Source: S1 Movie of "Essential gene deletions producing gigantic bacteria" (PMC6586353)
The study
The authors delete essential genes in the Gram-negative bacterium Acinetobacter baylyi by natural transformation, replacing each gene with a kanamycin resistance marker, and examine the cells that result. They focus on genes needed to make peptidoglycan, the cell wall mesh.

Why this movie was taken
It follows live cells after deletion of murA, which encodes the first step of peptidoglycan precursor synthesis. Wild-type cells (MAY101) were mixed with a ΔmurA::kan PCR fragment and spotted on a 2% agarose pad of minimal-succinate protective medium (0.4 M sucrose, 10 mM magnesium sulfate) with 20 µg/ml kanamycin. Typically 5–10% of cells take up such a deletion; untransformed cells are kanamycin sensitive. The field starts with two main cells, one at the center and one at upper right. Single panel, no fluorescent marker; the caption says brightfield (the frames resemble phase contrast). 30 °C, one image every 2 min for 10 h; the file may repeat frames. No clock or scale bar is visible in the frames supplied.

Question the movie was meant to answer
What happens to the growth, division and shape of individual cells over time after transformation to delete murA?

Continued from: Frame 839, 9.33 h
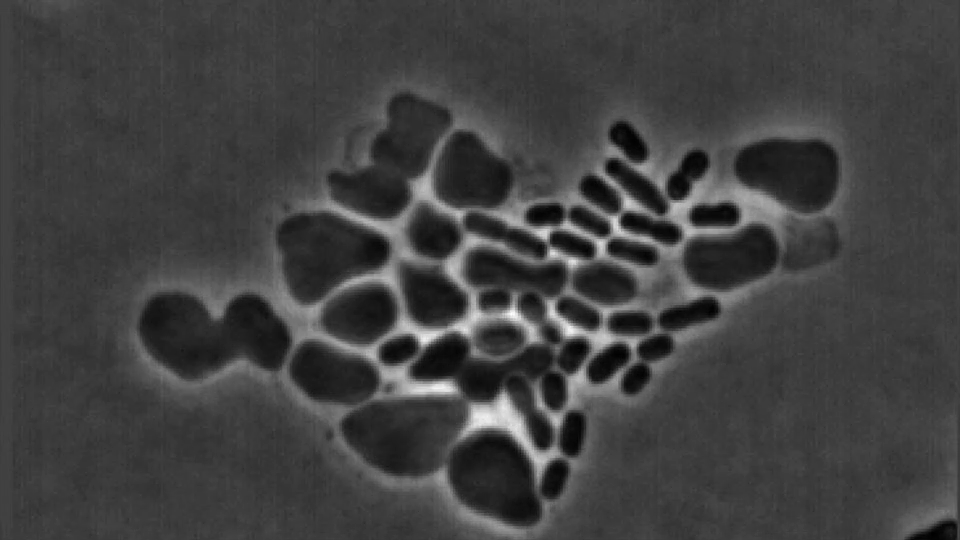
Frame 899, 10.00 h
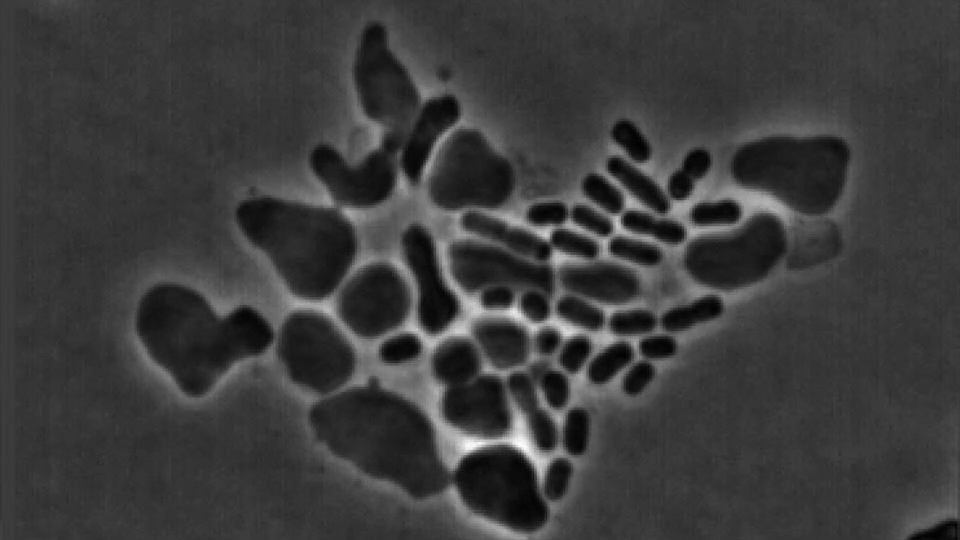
The wall-starved cells end the movie mostly intact and pressurised, flowing through gaps that a walled rod could not enter. An interior far-side cell grows a pointed tip toward a gap by 9.67–9.78 h, then by 9.89 h has slid between two larger cells as a narrow, dumbbell-shaped body and pushes the topmost cell outward. The cell behind stretches into the vacated space. Slow squeezing followed by a quick release suggests that compression drives this, rather than motility.

In the herniated two-lobed cell, the inner lobe shrinks while the outer lobe enlarges, so cytoplasm still passes through the neck and no septum has closed it. Irregular interior cells round up as crowding eases, and one draws in the thin arm it had extended between rods. The large lower cell keeps a small bleb from 9.44 h.

I see no new lysis. The largest survivors cover roughly eight to twelve times the area of the rods beside them, partly because soft cells flatten. The stalled rods and neighbour barely change, still fitting kanamycin arrest. Overall, rod shape failed first and regular division next, while growth outlasted both. This matches gradual MurA depletion in the affected branches of the pedigree, though the genotype remains inferred.

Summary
Rod-shaped bacteria use lipid II to build side wall and septum; deleting murA cuts off its supply, but existing enzyme and precursors should last for a while. The central cell grew and divided about hourly, giving four cells by 2.18 h, eight by 3.33 h and sixteen by 4.22 h. Its neighbour stopped lengthening at about 0.8 h and, apart from a waist that deepened early on, stayed arrested, as expected for a kanamycin-sensitive cell.

Shape loss came in two waves that follow the pedigree. From 4.10–5.24 h all eight descendants of one first-division daughter rounded; from about 5.9–6.8 h so did the descendants of one of the eight cells present at 3.3 h. The other three of those eight gave only rods, some dividing late and others stalling. Some rounded cells still divided until about 7 h, while others swelled without dividing into polygons. Lysis came in sudden steps by 5.75, 7.06, 8.62 and 9.27 h, but many swollen cells survived to 10 h, probably helped by sucrose and magnesium. Late on, compressed cells squeezed through gaps, herniated or were pushed out of the colony.

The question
After presumed murA loss, cells elongated and divided as rods for about four rounds, lost rod shape around a division, divided irregularly, then mostly enlarged without dividing, to roughly ten times a rod's area; some lysed. Growth thus outlasted shape and regular division.

The movie answers this clearly for the order of events in one lineage, but only partly for murA. Nothing visible reports genotype, there is no mock or other-gene control, and the persistent rods may be unmutated. Key frames are 2.78 h (normal division), 4.61 h (rounding beside rods), 7.55 h (swelling and ghosts) and 10.00 h (giant, irregular cells beside rods and the arrested neighbour).

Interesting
1. One founder yields both swellers and rods, in whole branches rather than at random, and each affected branch changes about three hours after it split off. Recombination may have changed only one DNA strand or chromosome copy, so that purely mutant cells arose at different divisions; in E. coli, polyploidy delays recessive phenotypes by three to four generations [PMC5839593]. Rods would live on inherited resistance enzyme, and the stalled ones fit this. Fairly confident; a lopsided MurA partition remains possible. Test: put a fluorescent reporter in the deletion cassette, tag MurA in the recipient, and trace the lineage.

2. Rod shape fails before septation in several cells. Septal synthases may capture scarce lipid II better than the elongation machinery. The order is clear, the mechanism a guess. Test: deplete MurA gradually while following fluorescent D-amino acid incorporation and labelled FtsZ and MreB.

3. Swollen cells mould, squeeze through gaps, herniate and sometimes seem to split, often without bursting. They resemble wall-free E. coli L-forms lacking murA, which protrude and divide without the division machinery [PMC4244569]. The outer membrane may carry much of the load. Confident in the deformability, unsure what bears the load. Test: push cells through microfluidic constrictions, with osmotic shifts, magnesium removal and peptidoglycan labelling.

